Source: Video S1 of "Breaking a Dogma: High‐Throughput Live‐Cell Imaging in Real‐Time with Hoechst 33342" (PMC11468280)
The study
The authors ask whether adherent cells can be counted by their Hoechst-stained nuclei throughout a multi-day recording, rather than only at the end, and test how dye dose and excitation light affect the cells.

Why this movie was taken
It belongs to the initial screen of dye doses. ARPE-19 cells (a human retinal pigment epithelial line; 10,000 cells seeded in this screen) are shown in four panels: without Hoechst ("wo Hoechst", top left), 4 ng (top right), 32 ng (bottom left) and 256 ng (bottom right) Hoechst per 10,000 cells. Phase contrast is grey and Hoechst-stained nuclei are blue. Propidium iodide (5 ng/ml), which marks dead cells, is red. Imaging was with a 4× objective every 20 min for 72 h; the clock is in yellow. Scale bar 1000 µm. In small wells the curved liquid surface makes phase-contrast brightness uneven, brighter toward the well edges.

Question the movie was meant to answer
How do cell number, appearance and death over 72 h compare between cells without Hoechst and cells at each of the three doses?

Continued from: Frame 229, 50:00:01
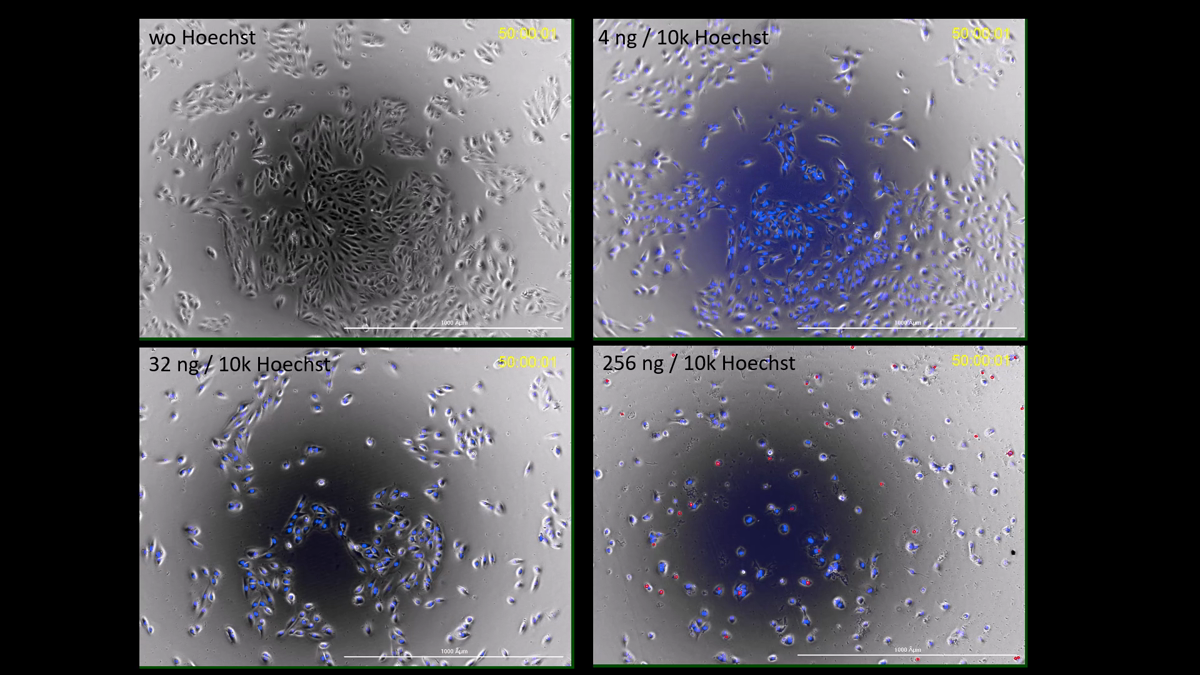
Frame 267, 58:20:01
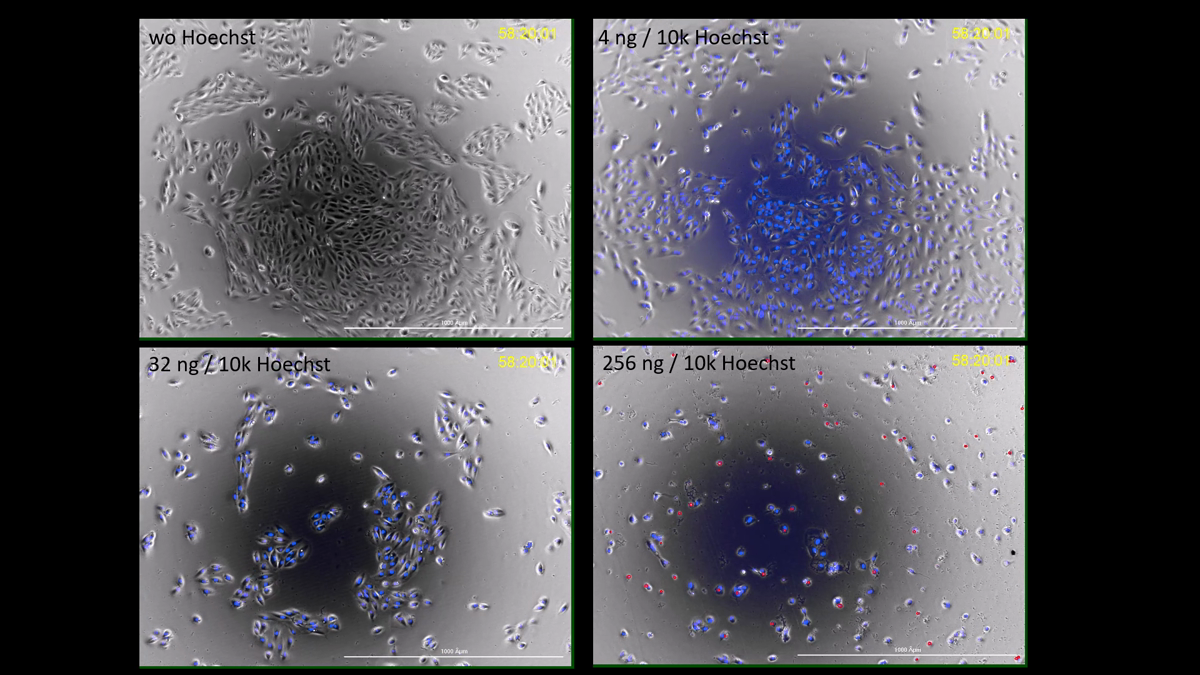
The 32 ng cells now behave as cohesive, contractile groups that reorganise faster than they grow. The arch thins over about three hours into a narrow bridge of stretched cells; its right-hand link parts by about 54 h and its left-hand link by 55 h. The freed cells draw together into a small central island, and those on the left form compact islands, while the upper-left stream narrows into a chain. Cell-cell adhesion, probably through cadherins, and actomyosin pulling from both ends would explain this. The bare centre persists and nuclei stay near 240 to 260, so motility still outlasts proliferation. The arch cells that had become small bright spheres re-expand and rejoin the groups without a visible division.

Without dye, the sheet merges with groups above it and gaps narrow as its cells pack more evenly. At 4 ng, where nuclei reach about 570, the central colony fills its inner gaps and the group above it closes on it, narrowing the strip between them. The older bare space on its left flank remains but begins to shrink.

At 256 ng propidium iodide-positive cells rise from about thirty-three to forty-five and debris increases. Hoechst-labelled nuclei fall to about 130 from roughly 170 at the start, which suggests long-arrested cells are steadily progressing to death.

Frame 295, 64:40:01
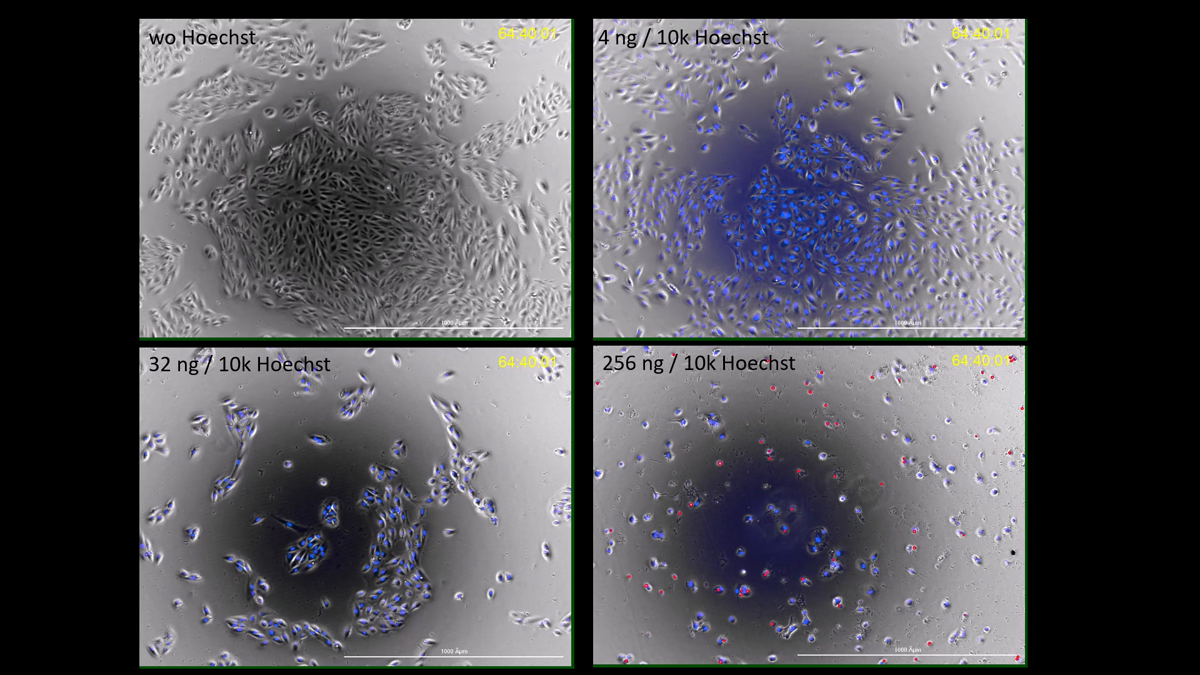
The 32 ng cells keep sorting themselves into tight islands and stretched chains without filling the well. The left island compacts into a smooth oval, as strong cell-cell adhesion and contractile tension at its edge would produce. Two cells leave it at about 61 h: one detaches completely, the other stays attached by a long, thin process. In the upper-left chain, cells collect at both ends as the middle thins, and the upper-right stream draws into a line that approaches the crowded right-hand group, where gaps open. A few cells in the left island round up brightly around 60–62 h, but no split is evident and nuclei stay near 240, so this does not show division.

Without dye, the sheet packs into smaller, aligned cells, though bare strips persist between it and neighbouring colonies. At 4 ng the colony also stays dense, with about 610 nuclei, and the strip separating it from the group above narrows to a thin cleft as both sides advance and divide.

At 256 ng propidium iodide-positive cells rise further, from about forty-five to fifty-five, most earlier ones still in place. The rounded survivors still do not spread, and death continues without a clear plateau.

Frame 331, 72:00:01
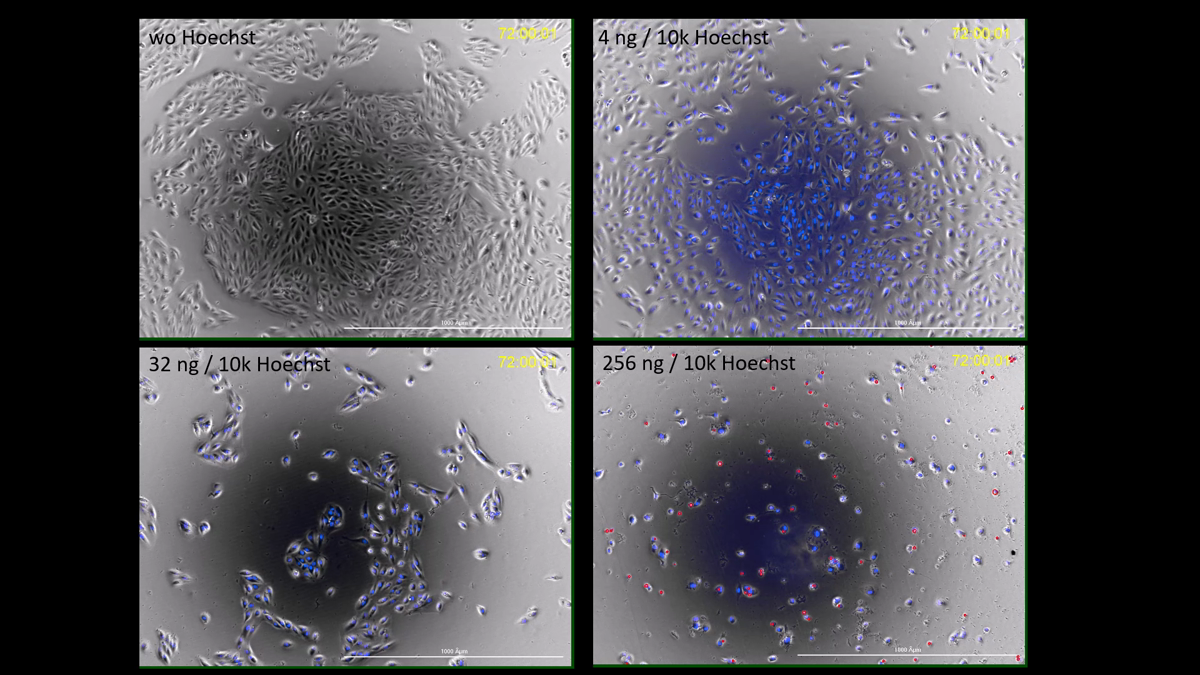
The 32 ng cells keep remodelling their contacts without filling the well. The tethered cell shortens back toward the left island by about 66 h, so its departure was temporary. The neighbouring small island then meets the larger one, and the two stay joined by a narrow neck, as adhesion balanced by contractile tension would produce. Meanwhile the crowded right-hand group loosens into a gapped network with thin, stretched cells at its edge. Number does not rise; countable nuclei fall to about 200, partly because they overlap in the islands and some cells leave the field.

Without dye, the sheet packs more evenly behind a smooth lower-left margin, with scattered bright, rounded cells, possibly in mitosis. At 4 ng the cleft closes, joining the upper group to the colony, and nuclei reach about 660. At 256 ng propidium iodide-positive cells number about sixty, while about 110 nuclei of the original 170 or so remain labelled with Hoechst, mostly in round cells amid debris.

Over 72 h, 4 ng permits growth similar to the undyed well in proportion, 32 ng allows little or no net increase after the first day while sparing motility, and 256 ng prevents spreading and division and kills a large minority. Unequal seeding limits exact comparison, and dye toxicity cannot be separated from photodamage here.

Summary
After seeding, ARPE-19 cells must attach, spread and divide, while Hoechst crosses their membranes and binds DNA. At time zero nearly all cells were round, and nuclear labelling rose within 40 minutes. By 6 h some cells without dye and at 4 ng were elongating. By 33 h they formed growing colonies, with divisions visible at 4 ng near 30 h, and by 50–72 h broad, aligned sheets, densest without dye. Nuclei at 4 ng rose from about 190 at 6 h to 660 at 72 h, doubling roughly every 36 h after the first day. At 32 ng the cells spread and migrated as actively, but nuclei stayed near 245 to 260 from 16 to 50 h and then did not rise: a central cluster at 33 h opened into an arch by 50 h, which parted at 54–55 h, and the cells ended in compact islands and chains. At 256 ng most cells stayed round. Propidium iodide first marked failed membranes at about 20 h 40 min and reached about thirty-three cells by 50 h, forty-five by 58 h and sixty by 72 h. The likely cause is dye on DNA obstructing replication and transcription, possibly with photodamage, so that cycling fails at doses that still permit motility, and survival fails at higher ones. In other cells Hoechst-type dyes activate ATM, Chk2 and p53 [PMC6123973].

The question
The movie answers well for the dyed wells, less exactly for the undyed one. Cells at 4 ng grew about 3.5-fold from 6 to 72 h. They looked more loosely packed than undyed cells, but that well also started sparser, and phase contrast suggests a similar proportional increase in both. Cells at 32 ng, which started no sparser than those at 4 ng, showed no net gain after about 16 h and no evident lasting propidium iodide signal. Cells at 256 ng barely spread, did not multiply and died progressively: Hoechst-labelled nuclei fell from about 170 to 110 while about sixty propidium iodide signals accumulated. Counts come from one field per dose, crowding hides some nuclei, and migration moves cells through the field. Seeding differences of about a fifth cannot explain the 32 or 256 ng effects; a small 4 ng effect cannot be excluded. Dye and light effects are not separated.

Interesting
First, the 32 ng cells kept crawling and rebuilding contacts while their number stayed flat, then gathered into smooth-edged islands. One large cell rounded up for about four hours from 40 h and flattened again undivided. This could mean a checkpoint arrest that spares motility, perhaps with failed mitoses, with cohesion outweighing spreading. Rat adipose stem cells briefly given a high Hoechst dose likewise hardly increased for two weeks and then resumed growth [PMC4916289]. I am sure of the behaviour, unsure of the cause. Tracking with FUCCI, EdU and γH2AX would test arrest; low-dose blebbistatin would test contractility.

Second, the 256 ng cells began to die about 21 h after loading, staggered to the end without a clear plateau, and many survivors remained round. This suggests accumulated damage with cell-to-cell variation. I am confident of the delay, less of the mechanism. Single-cell dye load could be related to death time, with caspase reporters and dark-kept controls.

Third, the 4 ng nuclei stayed labelled to 72 h despite more than tripling. Medium or released dye may replenish daughters, as transfer to unlabelled neighbours has been seen elsewhere [PMC4916289], or the initial load may suffice. I am fairly sure of the labelling, but display scaling is unknown. Washing out dye after loading and measuring integrated intensity across divisions would distinguish these.

